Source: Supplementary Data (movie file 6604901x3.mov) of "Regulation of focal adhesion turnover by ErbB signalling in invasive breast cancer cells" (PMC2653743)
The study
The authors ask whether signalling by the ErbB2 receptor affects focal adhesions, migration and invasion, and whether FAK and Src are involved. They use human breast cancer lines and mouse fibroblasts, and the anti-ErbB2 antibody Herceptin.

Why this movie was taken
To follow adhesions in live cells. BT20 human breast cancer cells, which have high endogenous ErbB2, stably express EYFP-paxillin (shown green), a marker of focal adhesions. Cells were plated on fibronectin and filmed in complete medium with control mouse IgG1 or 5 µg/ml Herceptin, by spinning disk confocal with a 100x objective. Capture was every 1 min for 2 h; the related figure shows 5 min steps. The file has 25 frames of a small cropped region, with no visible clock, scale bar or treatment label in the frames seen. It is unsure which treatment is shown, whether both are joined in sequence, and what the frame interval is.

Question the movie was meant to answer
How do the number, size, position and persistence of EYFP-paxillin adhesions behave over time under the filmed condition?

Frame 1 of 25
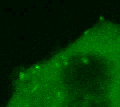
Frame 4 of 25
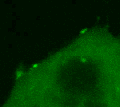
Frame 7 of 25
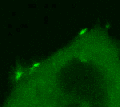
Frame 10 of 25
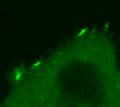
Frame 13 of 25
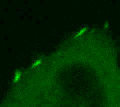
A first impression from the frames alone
The outer corner anchor appears to slide or treadmill away from its neighbour rather than stay fixed. Seen, estimated by eye: the centre-to-centre spacing of the two corner adhesions grows by roughly a third between frames 1 and 16, then levels off. The inner corner adhesion keeps almost the same offset from the far-corner adhesion after frame 5, so most of the later change lies with the outer one. Its outer end recedes and its inner part extends, most clearly around frames 10-13 when its fringe withdraws. This qualifies the earlier statement that the anchors hardly moved. Inference: the adhesion may lose paxillin at the cell-edge end and add it at the actin-linked end, so it persists as a site while its contents and footprint are replaced. Persistence scored only as present or absent would miss this.

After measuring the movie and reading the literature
The inner adhesion crept; the outer barely moved
In one breast cancer cell, two attachment points separate by about 40%, but it is the inner one (1 of 3 followed) that creeps along the cell margin, while the outer one lengthens almost in place; why it creeps is untested.

First, the limits. This is one cell in one movie, with three adhesions followed and one that translocates. There is no control movie, so nothing can be attributed to Herceptin, and the tests that would settle mechanism (half-bleaching, integrin or actin co-label, beads) cannot be run. The edge-timing test that could be run did not show that protrusion comes first.

The movie shows the margin of a BT20 cell carrying EYFP-paxillin; by shape it matches the Herceptin row of Fig 4D. The first reader noticed that two corner adhesions separate, and blamed the outer one.

The separation is real: 17.5 to 24.4 px, about 39%, then a plateau, and it survives leaving out frame 1 and other ways of locating the adhesions. The attribution is wrong. The outer-to-far distance is flat at 77 px, while the inner-to-far distance shrinks from 59.6 to 52.7 px. In raw coordinates over frames 2-12 the inner one moves while the others hardly do. The inner adhesion lies nearly on the line joining the others, so scaling or rotation cannot explain this.

The outer adhesion lengthens around a nearly fixed centre; its edge-side end does not recede, though it shifts about 1.6 px relative to the far one. Its fringe does withdraw around frame 12. The inner adhesion does what the reader imagined for its neighbour: its front advances about 9 px and its rear about 4 px with either neighbour as reference, and its first footprint returns to near cytoplasmic level while a new site lights up. Restoring the early background to late frames leaves the measured lengths unchanged, so bleaching is not the cause.

What drives it is inferred. Forward-biased assembly with rear loss fits best, but sliding along a margin bundle while growing remains a serious rival. The local margin advances together with the adhesion tip, leading by 0-2 frames in most positions, but that signal is blurred by the adhesion itself. The edge had first retracted, and the adhesion began to move when the edge was furthest back.

The paper reports larger, more peripheral, stable adhesions and scores persistence as first-to-last appearance. I found no displacement measurement, though its panels show the changing spacing. Figs 3 and 6 and the supplements contain no live adhesions.

The nearest work shows front elongation that follows an advancing lamellipodium; adhesion sliding and its explanation as treadmilling are also in print. What remains is a corrected, ordinary example.

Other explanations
1. Bodily sliding of a linked cluster along a margin actin bundle, while also growing at its front: about 30%. For: smooth motion along the margin, onset while the edge is retracted, I falls onto the O-F line (offset 1.2-1.8 to 0 px). Against: front and rear move at different rates (+9 and +4 px), so not rigid; growth during sliding would also give this. Paxillin alone cannot separate it.
2. First reader's version, O treadmills away, losing its edge end: under 5%. Against: O-F flat, edge end does not recede. For: O does shift about 1.6 px relative to F and its inner end extends by 2-3 px.
3. Drift, rotation, scaling: under 3%. Drift exists but cancels in distances; I is nearly on the O-F line, so no uniform scaling or rotation enlarges O-I, shrinks I-F and keeps O-F.
4. Bleaching or threshold artefact: under 3%. Cytoplasm fades from 89 to 48 with no pixel at 255, but the added-background control does not change length.
5. Replacement by an adjacent new adhesion: about 7%. For: dim tail at frames 6-11. Against: one continuous kymograph band.
6. O and F moved in tandem while I stayed: under 5%. For: from frame 1 to 25 raw I changes least. Against: that reflects the frame 1-2 jump and the common shift in frames 13-18; over frames 2-12 I moves and O and F hardly do.

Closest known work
Nearest: PMC4167701 (opened): beta3-integrin adhesions at filopodium bases elongate frontally, tightly following the advancing lamellipodium. Same: front growth alongside an advancing margin. Differs: fibroblasts, integrin marker, filopodia; no vacated rear footprint in the passages read. 
PMC6639384 (opened): states that focal adhesions show a sliding type of movement in migrating and stationary cells; same class.
PMC12642665 (opened; 2025 preprint, model): argues sliding is treadmilling with actin flow, not an intact object moving; same idea, but centripetal and simulated.
PMC8007706 (opened): inward sliding with an integrin mutant; differs in direction and cause.
PMC11217342 (opened): centripetal sliding with rapid disassembly; here the adhesion grows and persists.
PMC3136503 (opened): paxillin adhesion tracking; adhesion sliding named as a future measurement.
Left as new: only that one such adhesion occurs in this (probably Herceptin-treated) BT20 cell, beside two adhesions that keep their distance.

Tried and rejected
Tip spot as fourth reference: tracker stuck near x=101, y=15, not used. Cell-body phase correlation, frames 16-25: mostly small shifts, up to 2.5 px and inconsistent, not used. Threshold edge heights are noisy (jumps of several px), so edge timing was repeated outside the tip path; it showed co-advance but no clean lead, and my earlier stronger claim that protrusion comes first was lowered. Frame-to-minute matching with Fig 4D was inconclusive. The background control was a possible refutation that did not succeed.

